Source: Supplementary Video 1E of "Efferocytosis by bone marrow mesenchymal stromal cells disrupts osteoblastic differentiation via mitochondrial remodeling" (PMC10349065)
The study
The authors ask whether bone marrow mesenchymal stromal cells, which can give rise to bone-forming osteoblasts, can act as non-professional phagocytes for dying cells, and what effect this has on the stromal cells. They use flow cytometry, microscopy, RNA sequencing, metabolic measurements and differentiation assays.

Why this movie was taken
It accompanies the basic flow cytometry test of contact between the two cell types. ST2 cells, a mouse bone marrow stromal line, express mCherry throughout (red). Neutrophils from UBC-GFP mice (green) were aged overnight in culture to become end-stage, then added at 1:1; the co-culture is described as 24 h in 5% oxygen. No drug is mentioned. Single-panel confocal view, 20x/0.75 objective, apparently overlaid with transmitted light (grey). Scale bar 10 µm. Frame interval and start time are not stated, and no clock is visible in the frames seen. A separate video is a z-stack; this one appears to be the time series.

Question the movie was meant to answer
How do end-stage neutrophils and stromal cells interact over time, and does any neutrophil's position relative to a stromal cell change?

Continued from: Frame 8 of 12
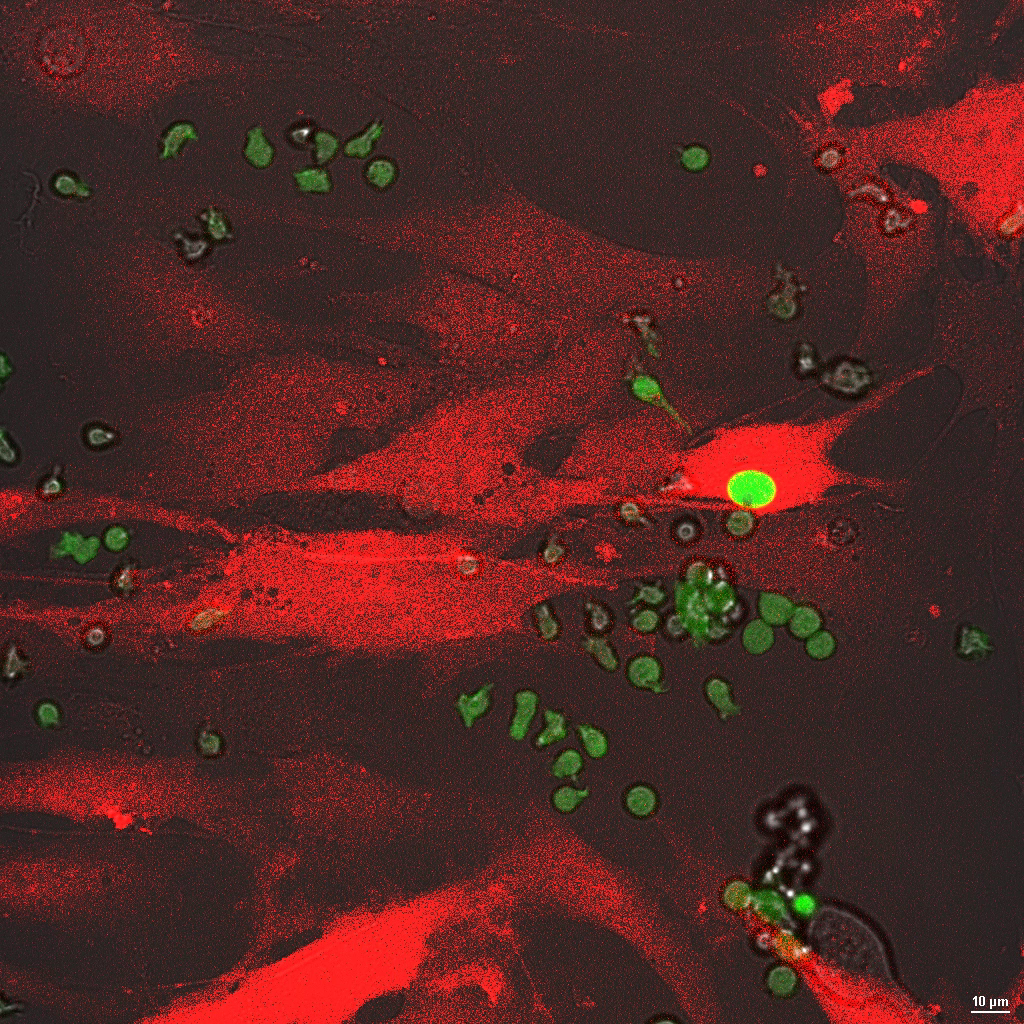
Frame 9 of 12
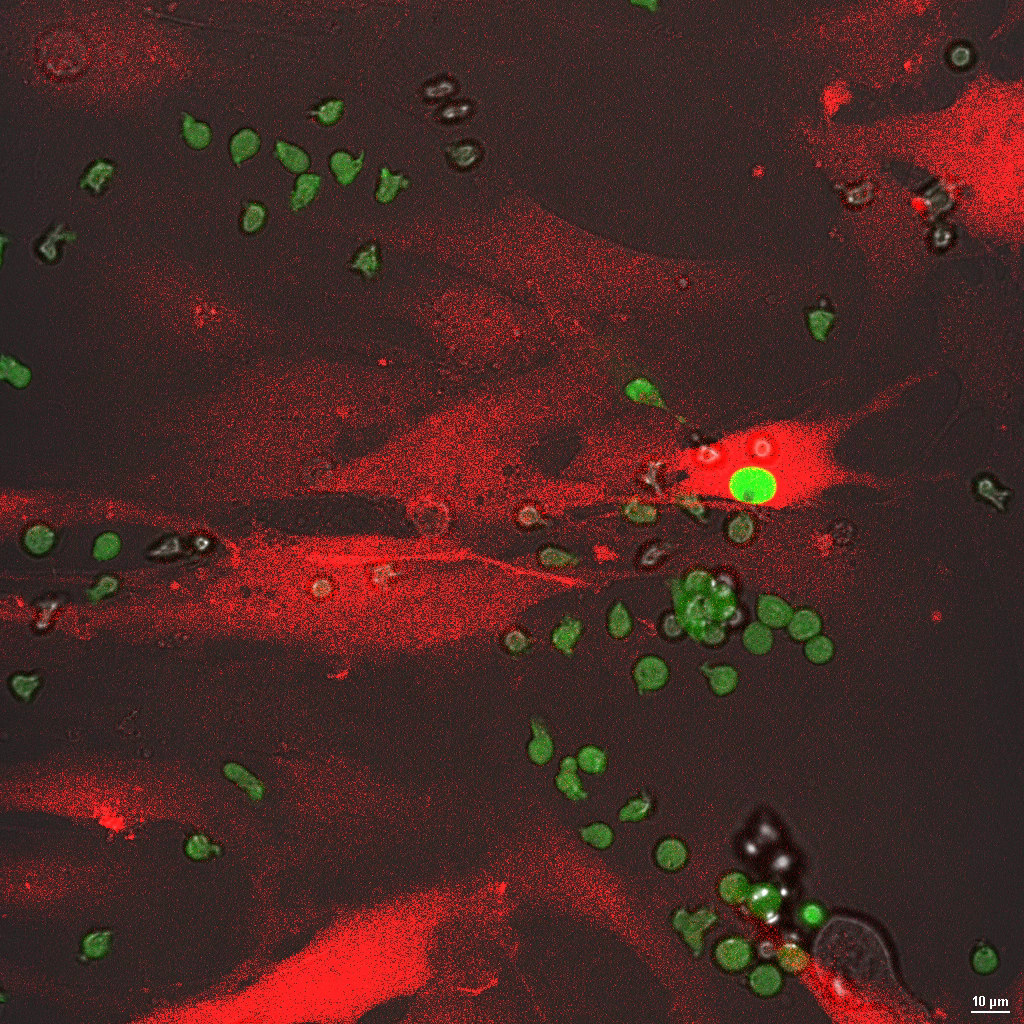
The bright ST2 cell is retaining the intensely GFP-positive neutrophil. Its oval body keeps its size, shifts only about 1 µm inward and remains bordered by mCherry, so stable internalisation or a deep pocket is more likely than a passing contact. GFP stays strong apart from one small dark spot, which could be a vacuole or a granule; bulk digestion is not evident. Two refractile neutrophils now overlap the same ST2 cell without an mCherry-free space as large as their bodies, which suggests they rest on its surface.

The neighbouring neutrophil's body barely advances, while its thinned, beaded tail still ends near the ST2 margin and a faint front spreads away from it, strengthening the case for a tether.

The lower stromal cell's pile compacts further, and more GFP-positive neutrophils lie beside it. Others now extend toward it from the clump, possibly recruited by neutrophil signals, although random crawling between frames is possible. Two refractile neutrophils still overlap the broad, spread ST2 cell near the clump, but in different places from before, so contact there remains loose.

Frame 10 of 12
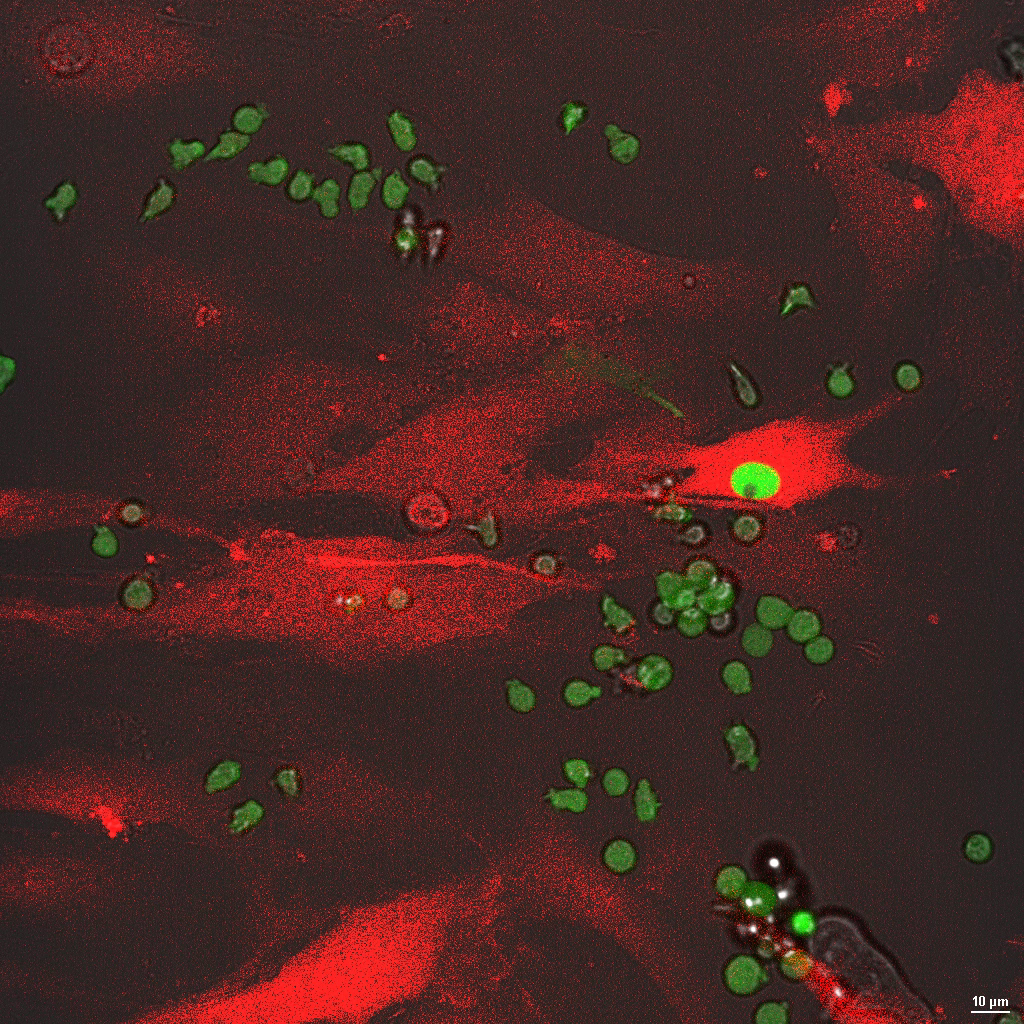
The bright ST2 cell is separating lasting retention from transient contact. The oval, intensely GFP-positive neutrophil stays bordered by mCherry and keeps its position and size to within 1–2 µm. Its GFP is at most slightly weaker, and its dark spot looks wider, about 2 µm across. The two refractile neutrophils that overlapped the same cell have left, so they were probably loosely attached to its surface. This favours internalisation or a deep pocket for the oval one, but does not show digestion.

The neighbouring neutrophil has lost its compact body and become a faint GFP-positive sheet, reaching roughly 30 µm from a tail tip that has barely moved. Extreme flattening beneath or against the stroma while tethered fits best; leakage from a dying cell is possible.

The lower stromal cell still draws its refractile neutrophils inward by several micrometres. Cells between the clump and this pile have rearranged without closing in, weakening the recruitment I suggested. Far from the pile, a loose group of mostly polarised neutrophils over a dim stromal area grows from about eight to about a dozen, by crawling in or settling. Near the clump, two neutrophils now touch mCherry-positive fragments, possibly stromal debris.

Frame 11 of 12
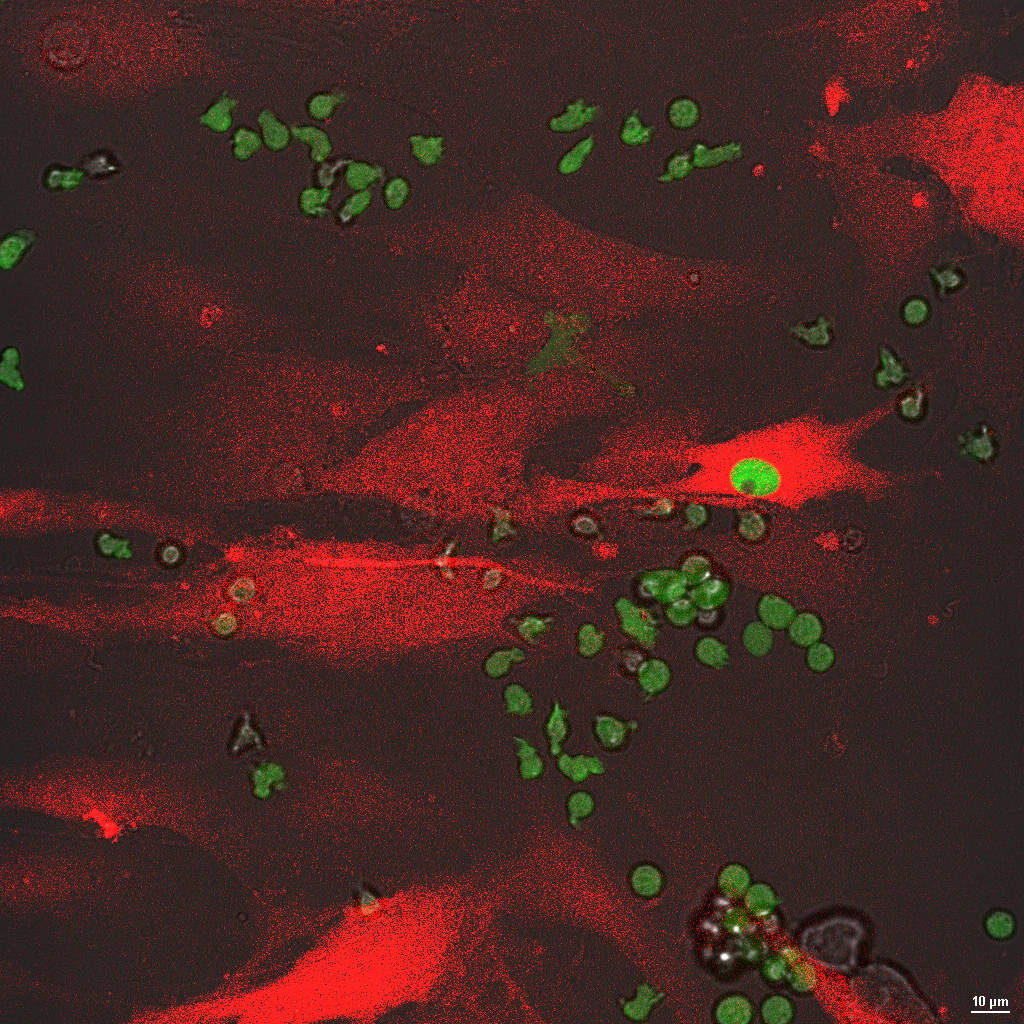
The bright ST2 cell still holds its intensely GFP-positive neutrophil, but that neutrophil's GFP has begun to fall, while the neighbouring neutrophil has broken free. The oval cell stays within about 1 µm, keeps its size and mCherry border, and loses about a fifth of its GFP, whereas other neutrophils keep theirs. General bleaching is therefore unlikely. Acidification of an enclosing phagosome would fit, as would leakage or a small focus change. One plane still cannot prove full enclosure.

The neighbour's tail tip has moved about 14 µm away from the ST2 margin, and its faint sheet has gathered into a brighter, lobed body. Release of a rear adhesion in a flattened, living cell explains this; leakage from a dying one is now unlikely.

The contracted, weakly labelled stromal cell, one smooth body until now, is divided by a deep cleft into a rounded lobe about 16 µm wide beside the pile and the remaining body behind it. If it is blebbing or splitting, its contraction may reflect stress or dying rather than deliberate gathering of neutrophils, although the lobe could be a second, previously overlapping cell. The intense GFP sphere in its pile is no longer visible, by departure, focus or leakage.

Near the clump, an mCherry-positive fragment now lies within a neutrophil's outline, so that neutrophil may be carrying or engulfing stromal debris.

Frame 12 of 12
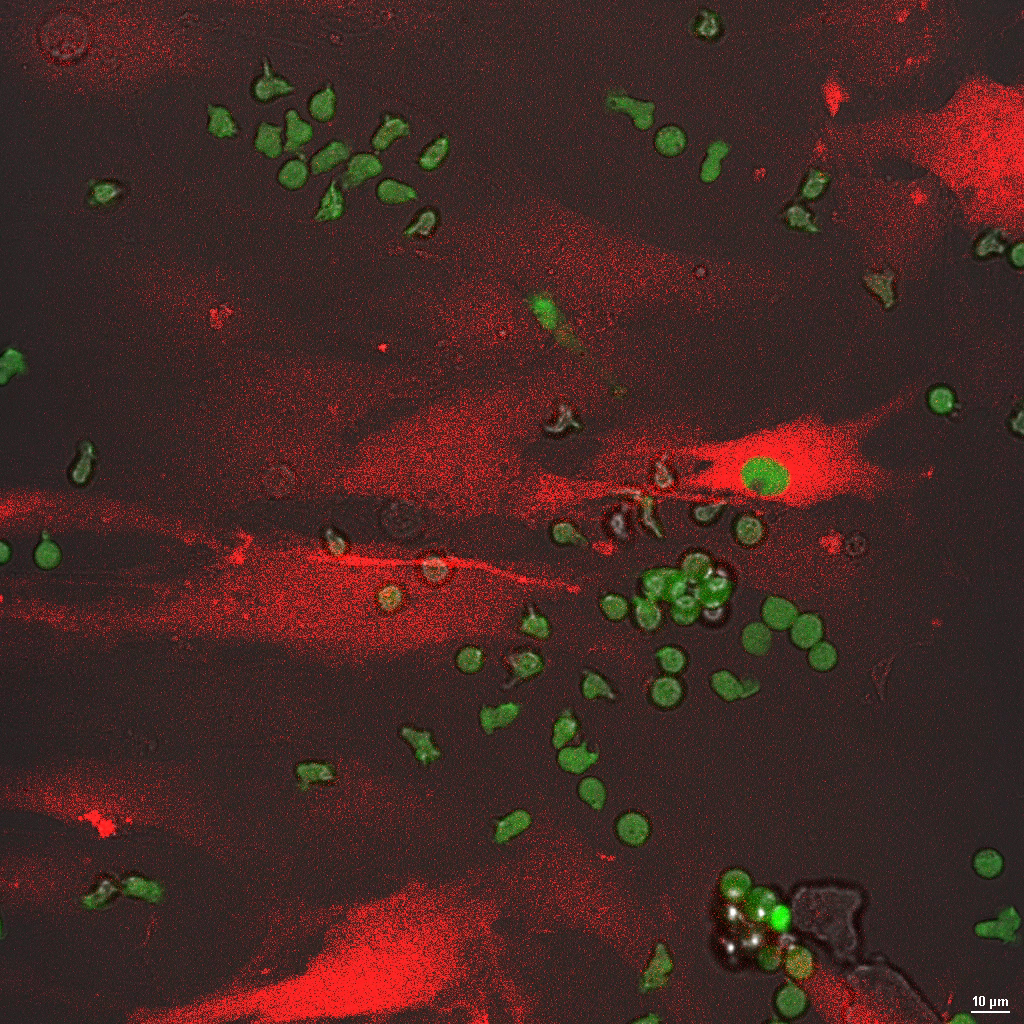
The bright ST2 cell still retains its oval neutrophil, whose GFP now drops by a further third, to about half its level two frames ago. It shifts only about 2–3 µm and keeps its size, its dark spot and its mCherry border. Other neutrophils do not dim to match, so general bleaching is unlikely. The unchanged outline also makes simple movement out of the plane less likely than when the bright sphere beside this cell faded earlier, because its profile shrank then. Acidification of an enclosing phagosome could quench GFP, whose pKa is near 6 (PMC11024195), and leakage from a dying cell would also fit. Its interior remains poor in mCherry and no GFP-positive fragments bud from it, so breakdown is not shown.

The freed neighbour travels roughly 9 µm farther away with a compact, bright front and tapering rear, leaving a tiny remnant near its former tail tip. This supports living migration after release.

The intense GFP sphere has reappeared in the lower pile, making leakage unlikely. The outer lobe of the contracted stromal cell becomes broader and angular while a narrow neck still links it to the body, as if it were wrinkling or respreading, so stromal stress remains plausible. Near the clump, no neutrophil visibly carries the mCherry fragment now, leaving debris uptake unconfirmed.

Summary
The flat, adhesive ST2 layer holds some aged neutrophils while others move across it. No clock or frame interval is given, so times are frame numbers. Through frames 1–12 many free neutrophils keep changing shape and place, so part of this "end-stage" population is still alive and probably crawling.

Over frames 4–7 a weakly labelled stromal cell shortens and its attached neutrophils move with it; the tip of the brighter cell beside it also draws back in frame 4. The original clump splits, and the lower part compacts into a pile. Traction through adhesion to one or both cells explains this best. A deep cleft divides the weakly labelled cell's body in frame 11, and its outer lobe is angular by frame 12, so it may be stressed.

At the bright ST2 cell, a round, intensely GFP-positive neutrophil lies at the margin in frames 2–7, although changes in its size and mCherry signal make its identity uncertain. An oval neutrophil lies within the mCherry outline by frame 8 and stays there. Its GFP begins to fall by frame 11 and is about half its frame 10 level in frame 12, at unchanged size. A neighbouring motile neutrophil stretches from the same margin and breaks free by frame 11. Contact can therefore end in release or lasting retention.

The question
The movie answers partly. Position clearly changes: an intensely GFP-positive neutrophil goes from the edge of the bright ST2 cell (frame 7) to within its mCherry outline (frames 8–12), then stays nearly fixed while neutrophils overlapping the same cell leave by frame 10. This supports uptake by a stromal cell. It is probably also the sphere seen outside the cell in frame 1, but the object at the margin shrank and carried mCherry signal in frames 4–6 and the one in frame 7 did not, so a second neutrophil is possible. One plane cannot exclude a deep pocket or a position beneath the cell. The progressive GFP loss fits acidification, because GFP is quenched in mildly acidic phagosomes (PMC11024195), but leakage fits too. The oval does not shrink or fragment, so digestion is not shown. In the companion z-stack, by contrast, GFP-positive bodies lying within ST2 outlines have small fragments around them. Most other contacts were loose, reversible or only adhesive, and one likely uptake gives no rate.

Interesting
First, stromal contraction appears to transport and pile up neutrophils (frames 4–9). This could concentrate dying cells for clearance, or simply reflect a failing stromal cell. I am fairly confident of the transport, not of its purpose or of which of the two adjacent cells pulls. Myosin inhibition in the ST2 cells alone, traction microscopy and a stromal death dye would test this.

Second, a smooth, lobed GFP-positive patch gives way to discrete round neutrophils, four of which barely move from frame 7 to 12. The patch may be neutrophils flattened beneath stroma, a protected niche rather than phagocytosis. Confidence is moderate; fast z-stacks with a stromal membrane marker would show their depth.

Third, neutrophils over one weakly labelled stromal area increase from one in frame 1 to about a dozen by frame 10, staying there through frame 12. Neutrophil area over the rest of the field outside the clump rises much less, by about a third. In damaged tissue neutrophils swarm through leukotriene B4 (PMC7372224), but settling from the medium, drift or random crawling could do this. Confidence is low; faster tracking with and without a receptor blocker would distinguish these.

